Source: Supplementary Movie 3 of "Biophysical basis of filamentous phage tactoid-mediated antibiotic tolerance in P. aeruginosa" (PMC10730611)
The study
The authors compare two rod-shaped filamentous phages, fd (infects Escherichia coli, about 0.9 µm long) and Pf4 (from Pseudomonas aeruginosa, about 3.8 µm long). Mixed with the polymer alginate, the phages assemble into spindle-shaped liquid-crystalline droplets called tactoids. The authors study their structure, physical properties and interaction with bacteria.

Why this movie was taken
It is a fluorescence recovery after photobleaching (FRAP) experiment on purified phage tactoids, without bacteria. Left: one fd tactoid; right: one Pf4 tactoid (each 1 mg/ml phage, 4 mg/ml alginate, 1 h at room temperature). The phages are fluorescent, presumably labelled with Alexa 488. Colour shows intensity: yellow high, blue low. A strong laser bleaches a small circular region, probably the one marked by the white circle; each tactoid is bleached more than once and bleaching events are labelled. Confocal, about 1.62 s per frame, 46 s in total, drift-corrected. Scale bars 5 µm.

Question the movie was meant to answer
Does fluorescence in the bleached spot change after bleaching, and how do the two tactoids compare?

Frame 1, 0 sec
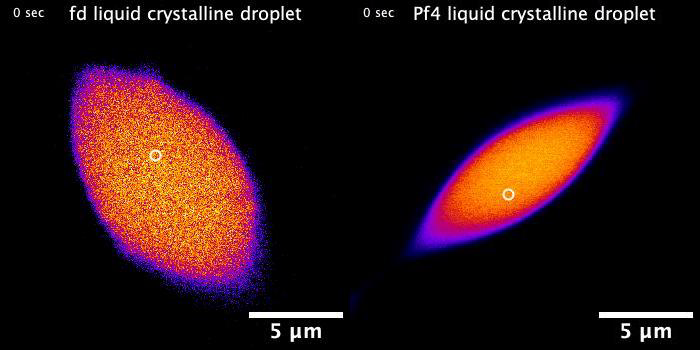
Each droplet is a crowd of filamentous phages, semiflexible rods of coat protein wrapped around single-stranded DNA, packed side by side without a membrane. Alginate probably holds them together by depletion: like the phages it is negatively charged, so it is unlikely to bind them, and the polymer gains free volume when the rods bundle. In other rod systems, alignment along the long axis, balanced against surface tension, gives the pointed spindle shape. Both droplets have that form here, the Pf4 tactoid slimmer and sharper-tipped, the fd one broader and blunter, which fits longer rods resisting splay and bending more strongly, though one example of each cannot establish this.

Both are intact, and the labelled phages fill each interior fairly evenly, including inside the circles, so no bleached patch is visible yet. The dimmer margins probably reflect less phage in the optical section where the droplet thins; the fd graininess looks like detection noise.

Bleaching will destroy dye, not remove phages, so any refilling must come from unbleached phages moving in. The circle, roughly 0.6 µm across, is shorter than one fd phage and far shorter than Pf4. Recovery would therefore mean rods sliding or diffusing past neighbours, as in a fluid; a lasting hole would mean they are nearly locked in place.

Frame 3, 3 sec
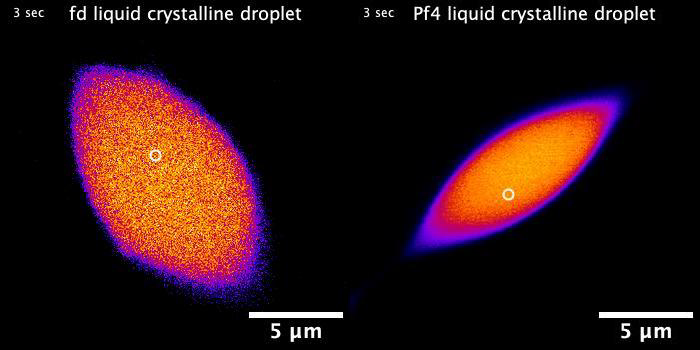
Neither tactoid changed visibly over these three seconds: both keep their outline, and the labelled phages inside each circle are as bright as their neighbours, so no bleached patch has appeared in either droplet. This is still the pre-bleach baseline. The imaging scan causes no obvious fading of the dye, which will make a later local loss easier to attribute to the bleaching laser.

The steady brightness does not mean the phages are still. Rods could be sliding along their neighbours and swapping places the whole time, but exchanging one labelled phage for another leaves the signal unchanged; only bleaching one group will make such movement visible. The fd grain reshuffles from frame to frame without any coherent drift, which supports detection noise rather than moving clusters of phages. The constant outlines suggest that any net gain or loss of phages, or any relaxation of droplet shape, is too slow to see in three seconds.

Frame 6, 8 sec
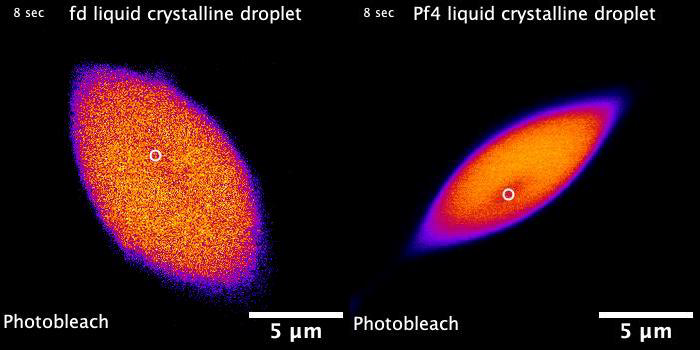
The bleaching laser has destroyed dye on a local group of phages in both tactoids; this frame carries the bleach label for each. In the Pf4 tactoid, even until 6 s, the bleached phages form a clear dark patch centred within about 0.2 µm of the circle and drawn out along the spindle axis in both directions, roughly 2.5 µm long by 1 µm wide. Its middle is nearly 30% dimmer than before, and the circle more so. Long rods sliding lengthwise, carrying bleached segments out and intact ones in before this image was taken, would give that shape; an elongated light spot seems less likely.

The fd phages were bleached too. Beneath the grain lies a shallower loss, at most about 17%, again stretched along the spindle axis but longer and broader than in Pf4, and centred about 1 µm along the axis from the circle. Shorter rods may already have exchanged over more distance, although a different dose, or a spot not quite where the circle is drawn, would also matter.

Both spindles keep their form, so the pulse removed fluorescence without visibly disrupting the packing. One post-bleach frame cannot yet show recovery.

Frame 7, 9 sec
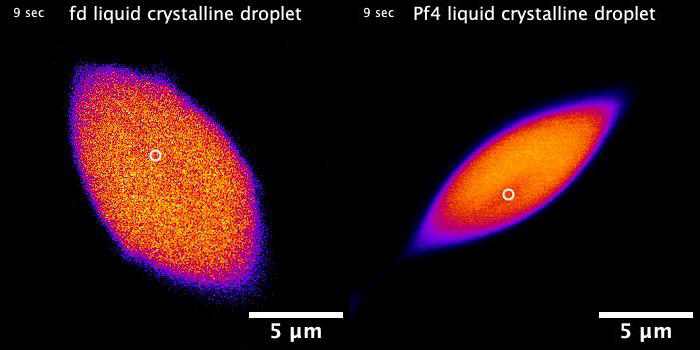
The Pf4 phages are sliding lengthwise. Within about 1.6 s the loss at the circle shrinks from roughly 37% to 21%, while the dim patch stretches along the spindle axis from about 2.5 to 3.3 µm and stays about 1 µm wide. Recovery is therefore well under way but far from complete, and it runs in one direction. The total missing signal has hardly changed: as the middle brightens, stretches further along the axis darken. That is what bleached dye being carried away looks like. Dye waking from a dark state would have shrunk the total instead. Because a Pf4 phage is longer than the patch, a rod bleached over a short stretch need only slide about a micrometre to bring intact dye in, without whole phages swapping.

The fd patch is fading as well, from about 10% below its flanks to roughly 5-8%. It is still detectable beneath the grain, so its phages are mobile, but single-frame noise of about 1% blurs the rate. An fd rod is shorter than the patch, so whole phages must be trading places.

Neither spindle changes visibly in this step, so the rods rearrange inside droplets that hold together.

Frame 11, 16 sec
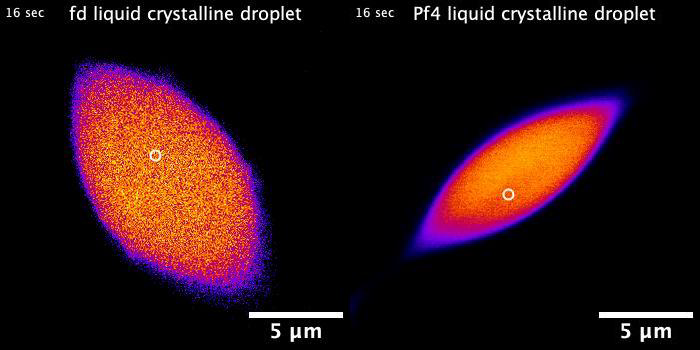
The bleached Pf4 phages are spreading out along the spindle rather than mixing through it. By 16 s the round-ended patch has become a faint lengthwise band, roughly 5-6 µm long but still about 1 µm wide. Its middle is about 12% dimmer than before the bleach, and the circle's surroundings remain about 9% below phages beside them. The band is now longer than one phage, so whole rods must have moved along the axis. The missing signal has not shrunk as the band lengthened, which argues against dye simply recovering. Fast sliding along neighbours with very slow sideways exchange explains both the quick early recovery and the lingering residue.

The fd patch behaves differently: it widens as well as lengthens, and its contrast falls to about 3% or less, close to the noise. Shorter rods probably slip sideways past one another more easily.

The fd droplet is also changing shape slowly. Since the start its blunt ends have extended, lengthening it from about 14.6 to 15.0 µm, while a low bump on the shoulder near one tip has crept away from that tip. The Pf4 outline is steady.

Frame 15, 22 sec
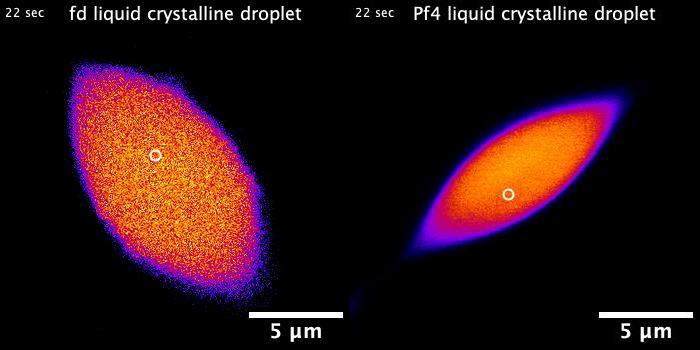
The two tactoids now differ in how completely their bleached phages have mixed. In Pf4 the lengthwise dim band persists: phages within it are still about 9-10% dimmer than before the bleach, against 2-3% on either side, and it has hardly widened. Around the circle the recovery has slowed greatly and is incomplete. The bleached rods are not stuck, because they have already spread far along the axis; they seem confined to their own lane among aligned neighbours.

In fd the bleached region can no longer be told from the phages beside it, so within about 14 s bleached and intact rods have mixed sideways as well as lengthwise.

Neither droplet has regained its lost brightness: Pf4 as a whole stays about 4% and fd about 2% below the start, with no new bleach. Bleached dye has therefore been diluted inside the droplets, not replaced from outside or reawakened.

The fd shoulder bump is still there, about 0.2 µm high, and further from the tip than at the start. Its persistence over many frames makes it a real slow feature of the surface, not grain.

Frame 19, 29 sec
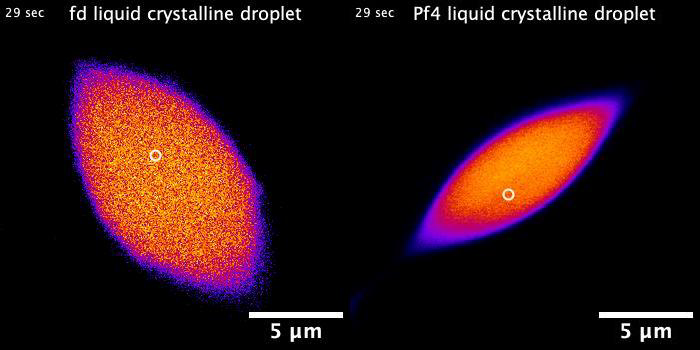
The Pf4 phages still carry the trace of the bleach about 20 s afterwards. The faint band along the spindle axis remains about 1 µm wide, and the phages around the circle are about 7% dimmer than those beside them. Beyond its original ends the band has filled in with bleached dye, so along the axis it is now much flatter. Sliding has evened out the mixture lengthwise, while sideways exchange has done very little in the same time. A single recovery curve at the circle would hide this by blending the two.

The fd interior is level within its noise, with no band left. The droplet's shape has been settling instead: it is now about 15.2 µm long, against 14.6 µm at the start, slightly narrower, and pointed more sharply at both ends. The shoulder bump has shrunk from about 0.25 to 0.15 µm since 22 s. Phages at the surface are probably rejoining the aligned body as elasticity and surface tension smooth the spindle. In tactoids of other rods, a disturbed shape also relaxes exponentially toward its resting form (PMC9120485).

The Pf4 outline does not change measurably.

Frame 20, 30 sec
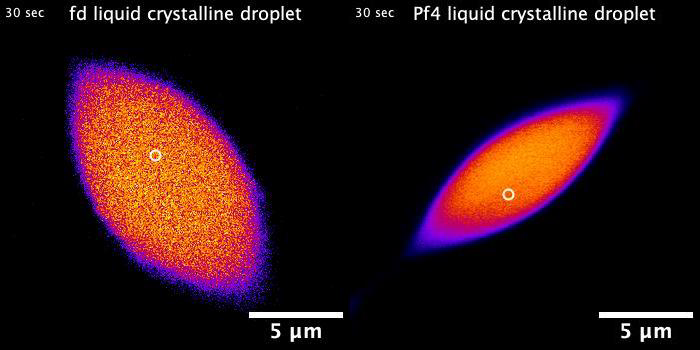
Little changes in this single step, and neither tactoid is bleached again. The Pf4 phages keep their faint lengthwise band, about 8% dimmer around the circle than alongside, so sideways mixing remains too slow to see between frames. The fd phages stay evenly mixed, with no dark spot at the circle.

The fd shoulder bump, which had persisted since the start while creeping away from the nearer tip, has now sunk to under about 0.1 µm, close to the flicker of the edge. Its disappearance completes a gradual smoothing more than it marks an event within this interval.

The fd dim fringe looks slightly broader, but by only a few hundredths of a micrometre, no more than in several other frames. Noise or a small shift of the optical section through a curved droplet explains it as well as thermal rippling does, and it does not show phages loosening from the surface. The tip is not measurably blunter.

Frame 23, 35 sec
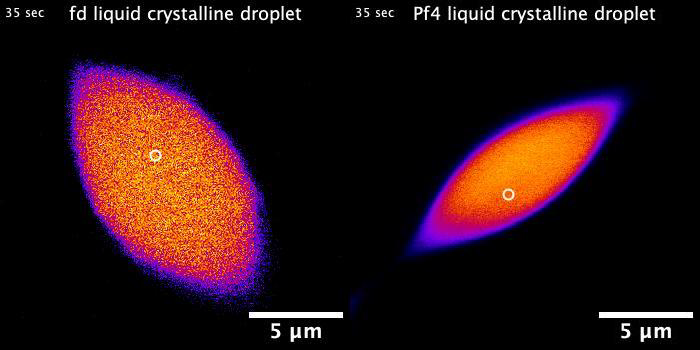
Neither tactoid was bleached again. About 27 s after the bleach the Pf4 phages still hold a faint lengthwise band, with the circle's surroundings about 8% dimmer than phages at its sides. The contrast has barely changed since 22 s, so what remains is being erased only by slow sideways exchange. The fd interior is level: its bleached phages have spread without trace.

The fd spindle has stopped reshaping. Its shoulder is now smooth, with no measurable bump, and its length has stayed near 15.1 µm over these five seconds. The fringe is slightly tighter than at 30 s, a small reversible change that says nothing about phages joining or leaving. A droplet whose edge began lumpy and ends smooth has probably relaxed from an earlier disturbance, perhaps a fusion or contact before the recording, though that was not seen.

A faint strand of signal continues beyond the lower Pf4 tip to a brighter spot cut off by the edge of the view, unchanged here. It may be a thin bundle of phages or a link to a neighbouring tactoid; nothing shows phages passing along it.

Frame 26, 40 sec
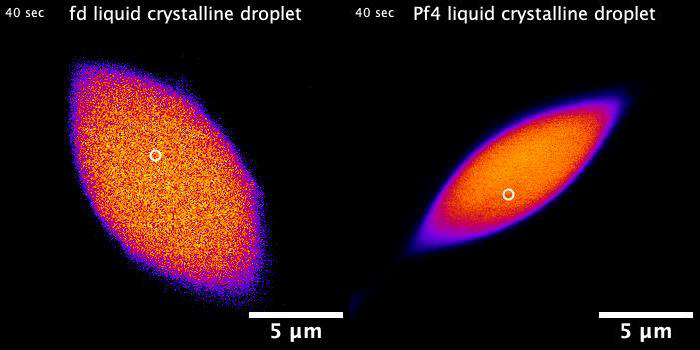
Neither tactoid changed visibly over these five seconds, and neither was bleached again. About 32 s after the bleach, the Pf4 phages around the circle are still some 6% dimmer than those at their sides, and the trace still runs as a narrow band along the spindle. The eye reads this interior as even because the band is shallow and the droplet is naturally brighter toward its centre. Its slow fading fits rods that slide freely along their neighbours but rarely trade places sideways.

The fd phages show no band or hole, only reshuffling grain. Since both droplets have been watched for the same time, the difference is informative: fd rods have mixed in both directions, Pf4 rods mainly in one. A rod about four times longer has more neighbours to clear before it can move sideways, which probably accounts for it.

The fd spindle holds the longer, smoother form it reached by about 30 s, and brief flicker of its dim edge stays within noise.

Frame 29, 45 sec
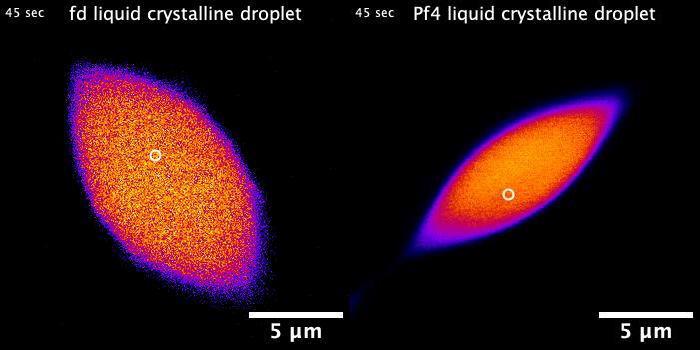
Neither tactoid changed visibly over these five seconds, and neither was bleached again. The Pf4 band persists about 37 s after the bleach: its phages remain about 9% dimmer than before it, against 3-4% at the sides. The fd interior is level and both spindles keep their shape.

The way the Pf4 patch grew gives a rough mobility. Its lengthening over the first seconds implies diffusion along the axis of about 0.2-0.4 µm²/s, while its nearly constant width allows less than about 0.01 µm²/s sideways. A free rod of Pf4's length in water should diffuse lengthwise at about 1 µm²/s, so crowding and alginate slow the sliding only a few-fold. In tactoids of a 1.2 µm filamentous phage, diffusion along the axis is about ten times faster than across it, and about 7.5 times for fd in its nematic phase (PMC4995677); the longer Pf4 seems more anisotropic still. The fd patch widened sideways at about 0.02-0.04 µm²/s, uncertain because of its noise but faster than Pf4.

So Pf4 phages are mobile within a shape-stable droplet, but mostly along their own lanes.

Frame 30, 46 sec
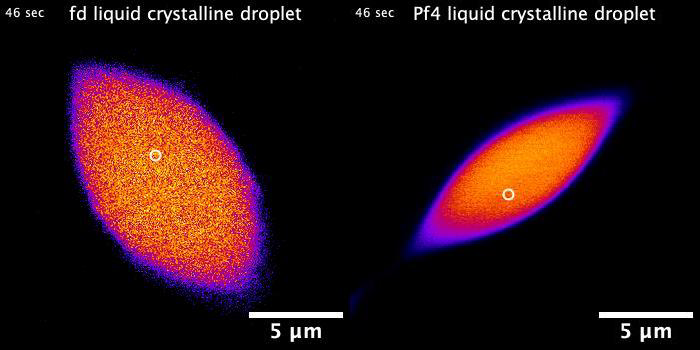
Neither tactoid changed visibly in this last second. The Pf4 phages still show the faint lengthwise band, about 6% dimmer around the circle than at its sides; the fd interior shows only grain, and its fringe flickers no more than before.

The movie ends with both droplets intact and both fluid, but in different degrees. The fd phages have mixed fully within the bleached region. The Pf4 phages have mixed along the spindle but not across it, so their recovery at the circle is partial. The whole Pf4 droplet is about 5% and the fd droplet about 2% dimmer than at the start; most of each loss came with the bleach and none returned. That supports movement of phages, not dye recovering from a dark state, as the cause of the brightening.

Only the pulse at 8 s is labelled, and no second dark patch appeared in any frame, so the repeat bleaches described for this experiment are not visible as separate events here.

The fd spindle finishes about 0.6 µm longer and smoother-edged than it began, whereas Pf4's outline never measurably changed.

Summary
Filamentous phages, bundled by alginate probably through depletion, align side by side in membraneless spindles. From 0 to 6 s both interiors were even. At 8 s, the only labelled bleach, both tactoids lost dye locally: Pf4 in a patch about 2.5 by 1 µm stretched along its axis, nearly 30% dimmer in the middle; fd in a broader, shallower patch, at most about 17% dimmer and half hidden by grain. By 9 s the loss at the Pf4 circle had fallen from about 37% to 21%. The patch then lengthened to a 5-6 µm band by 16 s without widening, and the total missing signal did not shrink. Pf4 phages therefore slid along their neighbours and carried bleached dye away; dye recovering from a dark state would have reduced the total. The band was still faintly present at 46 s. The fd patch spread in both directions and was indistinguishable from its surroundings by about 22 s. The Pf4 outline stayed fixed, while the fd spindle slowly lengthened and smoothed. Intensities are read from the colour scale, so percentages are approximate.

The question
Yes, fluorescence in the bleached spot recovers in both, within seconds at first. A related study also found recovery within seconds in Pf4 tactoids (PMC7060675). They differ in completeness. Relative to phages alongside, the fd spot goes from about 10% dimmer at 8 s to level within noise by about 22 s. The Pf4 spot goes from about 17% dimmer at 8 s to 13% at 9 s, 9% at 16 s and 6% at 46 s. Pf4 rods move quickly along the axis, about 0.2-0.4 µm²/s, but less than about 0.01 µm²/s across it; fd rods exchange sideways faster. Both interiors are fluid, and the Pf4 residue reflects one-directional mixing, not rods locked in place. With one droplet of each and a noisy fd signal, speeds along the axis cannot be ranked. Nor did any repeat bleach appear in this file.

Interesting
First, the Pf4 bleach survives as a lane along the spindle. Confidence is high that the band is real, moderate that rod length causes it: more neighbours must be cleared for a sideways step. Bleaching stripes along and across the axis, in phages of several lengths, would test it.

Second, the fd spindle lengthened from about 14.6 to 15.2 µm and narrowed slightly, mostly in the first 25 s, while a bump on one shoulder crept about 1 µm away from the nearer tip and vanished by about 32 s. Pf4 showed nothing similar. It may be relaxation after an earlier fusion or contact. Confidence is good that the shape changed, low about the cause; a section through one plane could also contribute if the droplet tilted. Longer three-dimensional imaging would test it.

Third, a faint strand runs from the lower Pf4 tip to a brighter spot at the edge of the view. I am confident that it persists, but not what it is. A wider field, with bleaching across the strand, would show whether phages travel along it.

